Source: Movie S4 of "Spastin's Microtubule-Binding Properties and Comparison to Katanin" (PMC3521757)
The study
The authors use purified proteins, without cells, to compare how two microtubule-severing AAA ATPases, human spastin and human katanin (p60 subunit), interact with microtubules. They use fluorescence microscopy, co-sedimentation and electron microscopy.

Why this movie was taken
It follows the microtubules themselves, rather than the enzyme, while katanin is present. Microtubules made from pig brain tubulin carry the dye Alexa Fluor 555 and appear bright on a dark background. Full-length human katanin (5 nM, made in insect cells) is unlabelled and so cannot be seen; 1 mM ATP is present. In the paper's activity assays, microtubules are stabilised with paclitaxel and held on the glass of a flow cell by anti-tubulin antibodies; the caption does not repeat this for this movie. The paper does not say what the round bright spots are. Single greyscale panel, 24 frames, printed clock from 00:00 to 46:00 (minutes), about 2 min per frame. Field of view 80 × 80 µm. No control without enzyme is shown in this file.

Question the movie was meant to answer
Do microtubules change over time in the presence of katanin and ATP, and if so how, when and where along their length?

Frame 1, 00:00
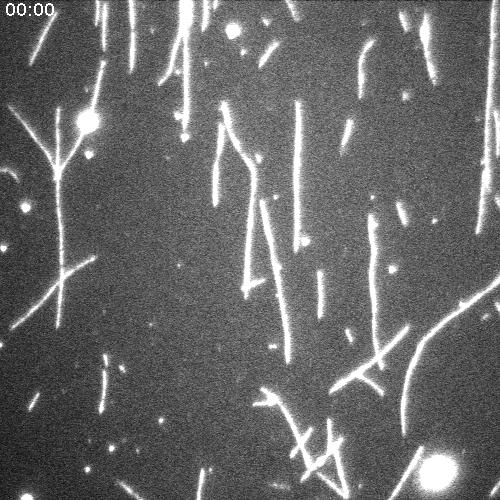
The system is a reduced version of microtubule severing: polymerised brain tubulin, katanin and ATP, with no cell around them. Each microtubule is a hollow tube of αβ-tubulin dimers joined end to end into protofilaments, which bind side by side. Katanin is a AAA ATPase; other work indicates that it assembles into hexamers on the lattice, grips the tubulin C-terminal tails and uses ATP hydrolysis to pull dimers out. If enough neighbouring dimers are lost, the tube breaks. Because only tubulin is labelled, the enzyme's action must be read from gaps, thinning or shortening ends, and without an enzyme-free control, light damage remains an alternative cause.

At the start, the microtubules are largely intact, from pieces of a few micrometres to filaments over 30 µm long, and most are continuously labelled. Many share one orientation, probably set by flow during loading, and some hold bends, consistent with attachment to the glass. Several cross or overlap, and the brightest stretches are probably bundles. A few collinear pieces are already separated by short gaps, which could be early cuts, breakage during handling or simply neighbouring filaments. The round spots are probably tubulin or dye aggregates. One frame cannot show whether katanin is already working.

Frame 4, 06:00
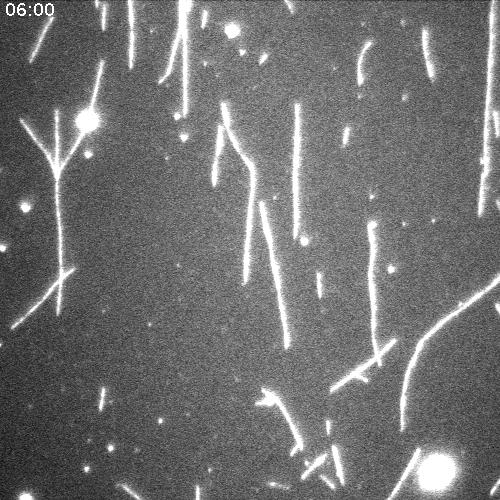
The microtubules are losing tubulin mainly from their ends, rather than being chopped along their length. Over six minutes, many free ends retreat by about 2–4 µm, fairly steadily, while the remaining lattice stays bright and in place, so bleaching cannot explain the loss. The loss is often lopsided: in both oblique filaments that cross longer ones, one end recedes by 3–4 µm while the other barely moves. This suggests that the two structurally different ends differ in stability, although polarity is unmarked, so plus and minus cannot be assigned.

Several of the shortest pieces have disappeared, as expected when a similar end loss consumes less starting polymer. The tangled cluster comes apart largely as its members shorten, though a cut could be hidden at its overlaps. I see no clear new gaps within isolated filaments.

Katanin may be removing dimers at ends, where they have fewer lattice neighbours; in other work, katanin can depolymerise ends. Spontaneous disassembly remains possible without a control.

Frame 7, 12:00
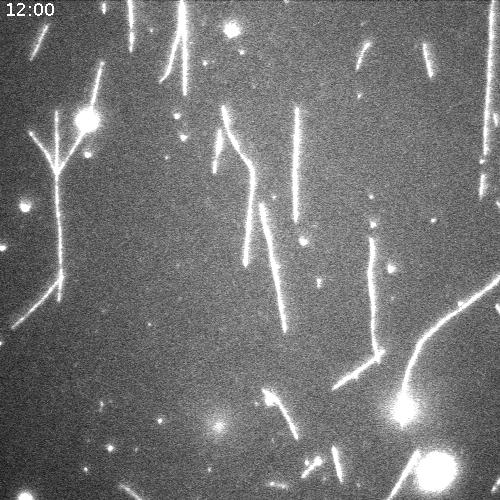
End loss continues at about the same pace, and it is strongly one-sided. Microtubules of very different lengths each lose roughly 2–3.5 µm from one end in six minutes, typically 0.35–0.5 µm/min, while the opposite end usually recedes by less than 1 µm. Both oblique filaments keep shortening from the same end as before. A rate set by the end rather than by length fits dimers leaving the tip, probably the less stable of the two polar ends. Short pieces therefore shrink to remnants or vanish.

One long microtubule near the field's edge now shows an internal gap, which opens by 08:00 at about 1 µm and reaches roughly 3 µm by 12:00, with a spot left inside it. It looks like severing, but this stretch was thicker and slightly kinked at the start, and the thick part shortened from below before the gap appeared. Two overlapping microtubules, the upper one's tip retreating out of the overlap, therefore explain it better than a cut.

Another retreating tip leaves a spot behind, so that aggregate is probably stuck to the glass, not part of the lattice. A drifting aggregate now obscures the long curved microtubule's end.

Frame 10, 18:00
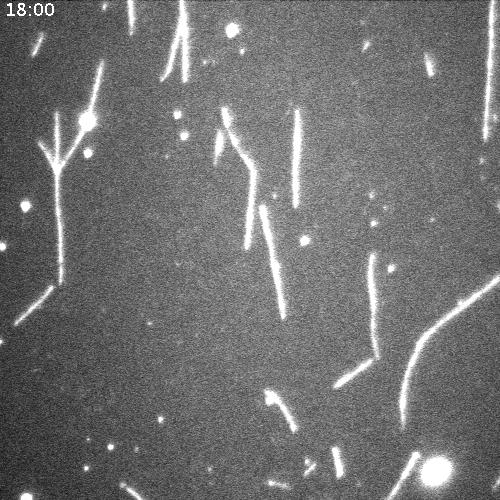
The microtubules keep losing tubulin from one favoured end, still at roughly 0.3–0.5 µm/min. Most lose 2–3 µm from the same end as before while the other hardly moves, and short pieces shrink to remnants. This persistent asymmetry fits a polarity-dependent difference in tip stability. The long curved microtubule's end, no longer hidden, has lost only about 0.6 µm in six minutes, so it has so far behaved like the slow ends. Filaments look wider only because focus has softened.

Both oblique microtubules now stand clear of the filaments they crossed. Their tips retreated through the contacts, so these separations are end loss rather than cuts.

At the gap near the field's edge, the upper segment loses about 2.4 µm from its gap-side end, at the ordinary fast-end pace, while the short segment beyond erodes mainly from its far end until only faint traces remain. Matching directions of loss would fit one microtubule cut in two, but they are equally expected of two neighbours of the same polarity, which the earlier thick overlap favours. No other convincing internal gap opens, and without a control, katanin's part in the end loss stays unproven.

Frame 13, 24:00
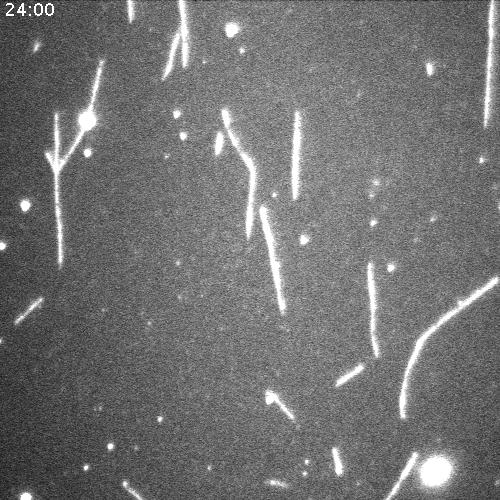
The microtubules go on losing dimers from their tips, on average a little more slowly, about 0.3 µm/min, and each tip keeps its own rate. The lower end of the forked group and the left oblique microtubule each retreat by 2.7–2.9 µm in six minutes, while the central bent microtubule loses about 1.8 µm and the two broad, straight ones beside it only about 1 µm. Broad filaments may be bundles whose members end at different points, or may be more stable, but the centre is lit more strongly and its signal is clipped, so brightness alone cannot show bundling; the tapered tip of the bent microtubule does fit staggered ends. Opposite ends still recede by little, and short pieces shrink to specks or vanish.

The long curved microtubule's end, which had been receding no faster than a slow end, now loses a little over 1 µm, most of it after 20:00. An end can therefore hold for many minutes before disassembling faster, perhaps until a local obstacle or more stable patch gives way.

No convincing internal gap opens, so severing remains undemonstrated. The surviving lattice stays bright, which argues against bleaching, but not against spontaneous disassembly.

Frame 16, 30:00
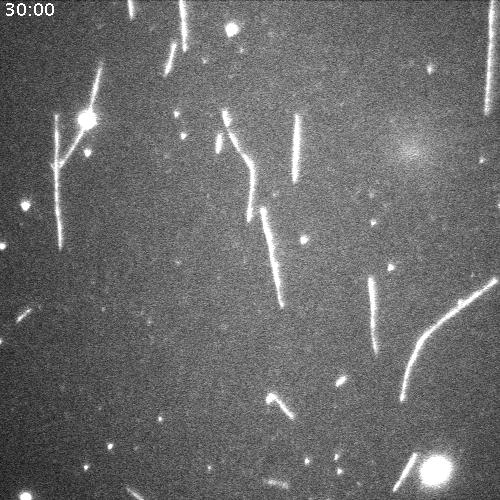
The microtubules still lose tubulin mainly from one end, and the rate of a single tip can change over time. The central bent microtubule, at 1.8 µm in the last interval, now retreats about 2.6 µm in six minutes, and the straight one beside it speeds up from about 1.3 to 2.6 µm, whereas the bright neighbour at the bent one's tip loses only about 1 µm. The long curved microtubule also loses about 2.6 µm, steadily, so its earlier hold has given way to sustained disassembly. The filament running through the left aggregate, whose upper tip had been still, begins to lose that tip after 26:00. A tip probably speeds up once a more stable patch, or the longer member of a bundle, has been consumed.

At the top, the side branch separates from its longer partner by 28:00. Its near end recedes about 1.5–2 µm while its far end moves little, so tip retreat from the contact explains this, although a cut hidden at the overlap is possible. One short microtubule shrinks off a spot left at its lower end and becomes a speck itself by 30:00; the spot is probably a glass-bound aggregate or a tiny remnant.

Isolated lattices show no convincing new gap, so end loss dominates; katanin's contribution remains unproven.

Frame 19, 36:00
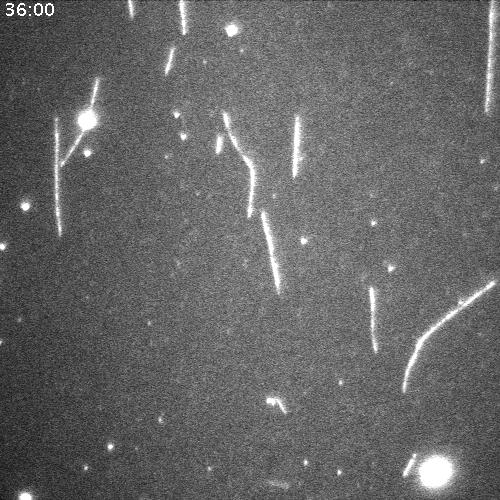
The microtubules keep disassembling from their tips, and each tip sets its own pace. The lower tip of the left vertical microtubule, the long one at the top and the short one beside the largest aggregate lose about 2–3 µm in six minutes from one end, while their opposite ends scarcely move. The bent central microtubule, fast in the last interval, now loses only about 1 µm, whereas the bright neighbour at its tip does the opposite, speeding up from about 1 to 2.7 µm. Tips can slow as well as accelerate, even side by side; this weakens my idea that loss simply continues once a stable patch is consumed.

The fork opens because the oblique microtubule's slower, lower end withdraws by roughly 1 µm from its partner, as its upper tip loses about 1.6–2 µm. Both ends can therefore shed dimers, at different rates.

One short oblique piece shrinks to a speck and the one at left disappears, yet a roughly 3 µm rod beside the bent microtubule barely changes, so stability varies between lattices, perhaps through bundling or local attachment. No clean internal cut appears, and katanin's role remains unproven.

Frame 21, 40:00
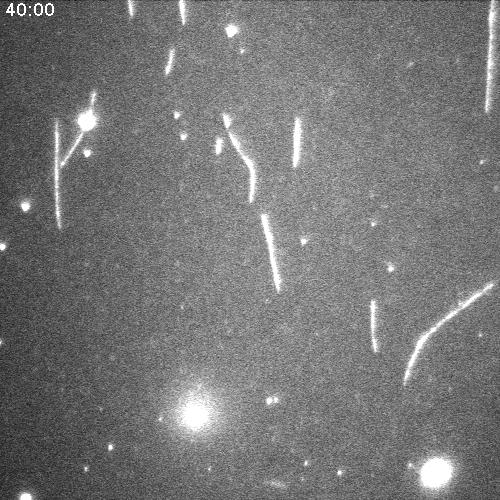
The bent central microtubule now shows the clearest internal gap since the one near the field's edge, but it did not open suddenly. The stretch below the broad stub of about 2 µm at its slow upper end had already thinned, to about half the signal of the lattice on either side by 30:00, and at 40:00 it falls to about 40%, leaving a dark break of under 1 µm. Katanin may have removed dimers here bit by bit until the lattice was cut. However, the stub has been broader than the rest from the start, so a short microtubule overlapping the end of a longer one, which slowly recedes from beneath it, would look similar, and light damage is not excluded. Whether the gap widens will help.

Tip disassembly still removes most of the polymer. The same microtubule's lower tip speeds up again, losing about 2.5 µm in four minutes, so slowing was temporary. The short microtubule nearest the long curved one loses about 2 µm from its upper end, mostly after 38:00, while its lower end holds. Most neighbours lose their lower ends, so its polarity is probably reversed. The rod beside the largest aggregate shrinks to a speck, and the small hooked piece vanishes, leaving two spots.

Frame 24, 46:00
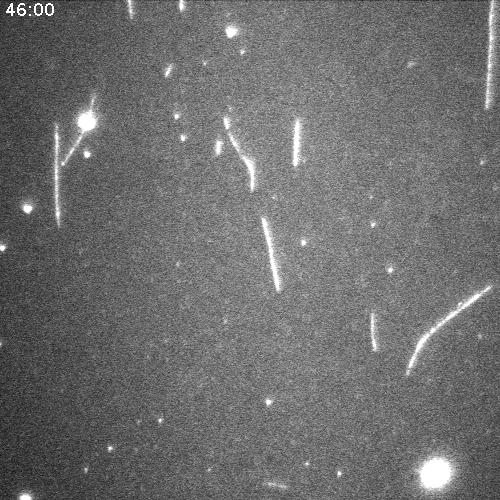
The microtubules divide more sharply into dissolving and stalled ones: about half of the larger tips now move by 0.1 µm/min or less, although 0.3–0.4 µm/min was usual before. Over six minutes, about 1.5–2 µm is lost from the lower tips of the long curved and bent central filaments, and about 2–2.5 µm from one end of two short filaments near the top. In contrast, the two straight filaments flanking the bent one's lower tip lose 0.5 µm or less from their lower ends, and the left vertical filament's once-fast lower tip nearly stops. Proximity alone therefore does not set the rate; local attachment, bundling or lattice differences probably contribute. The short microtubule beside the curved one again loses almost only its upper end, supporting reversed polarity.

The break in the bent microtubule has not widened, and its roughly 2 µm stub persists. A complete cut should expose a fast-losing end on that stub, so severing now looks less likely than a thin region or end-to-end neighbours.

Overall, the movie shows mostly asymmetric, intermittent end loss, with internal cutting rare or unproven. Katanin could drive this, but only an enzyme-free control could separate its action from spontaneous disassembly.

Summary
In this cell-free system, dye-labelled microtubules sit with unlabelled katanin and ATP. In other work, katanin assembles on the lattice, pulls tubulin dimers out, and breaks the tube once enough neighbours are lost; it can also remove dimers from ends (PMC6618852). Here, the microtubules mostly shorten from their ends. From 00:00 to 18:00, one end of most filaments retreats at roughly 0.3–0.5 µm/min while the other scarcely moves (often about 0.06 µm/min), and many short pieces vanish. The retained lattice stays visible and in place, so bleaching or sliding cannot explain the loss. Each tip keeps its own pace, and single tips hold, start, slow and speed up again; by 46:00 about half of those followed have nearly stalled. The straight central microtubule falls from about 24 µm to 7–8 µm, and the oblique one at left is gone by 36:00. Crossing filaments separate largely because tips retreat through the contacts. Only two clear internal gaps attract attention: one opens by 08:00 where two filaments probably overlapped, the other emerges by slow thinning and is a clear break at 40:00. Katanin may contribute by removing end dimers, but spontaneous disassembly could look the same.

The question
The movie answers partly. Microtubules clearly change while katanin and ATP are present: comparing 00:00, 12:00, 24:00, 36:00 and 46:00 shows progressive, unequal loss from the ends, with little convincing internal cutting. In the same paper's spastin movie, by contrast, filaments break within tens of seconds into rows of many small pieces; here the number of objects falls instead of rising. The candidate cuts are the gap near the field's edge (08:00–12:00), better explained by a tip retreating from an overlap, and the break in the bent microtubule (40:00–46:00), which did not widen. Cuts within bundles or between frames could be missed. The movie cannot show that katanin causes the loss, because the enzyme is invisible and there is no control lacking enzyme or ATP. Elsewhere, paclitaxel-stabilised microtubules lost only about 0.24 nm/s (0.014 µm/min) per end without katanin, and 2.2 nm/s (0.13 µm/min) with 250 nM fly or frog-type enzyme assays (PMC6618852). The faster loss here, at 5 nM, exceeds both, so differences in microtubule stability between experiments cannot be ignored.

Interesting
1. Most microtubules have one fast and one slow end. This probably reflects polarity, though uneven attachment could contribute; I am confident of the asymmetry, less of its cause. Polarity-marked microtubules with labelled katanin, with and without ATP, would show which end loses dimers and whether katanin gathers there.

2. Tips switch between stability and loss. The upper tip of the filament passing through the left aggregate holds until about 26:00, then loses nearly 6 µm by 46:00; the top-left vertical filament loses about 8 µm by 24:00, then nearly stops. Lattice defects, attachment or bundling could set these switches. I am confident of the switching only. Faster imaging with labelled antibodies and lattice-defect markers could test this.

3. Several tips slow late, yet the short filament beside the curved one keeps losing about 0.3–0.4 µm/min. Falling katanin activity could contribute, as could released tubulin, since free tubulin inhibits katanin and leaves slow depolymerisation rather than rapid severing (PMC10136189), but a uniform slowdown does not fit. This is tentative; adding fresh enzyme, ATP or free tubulin separately would test it.

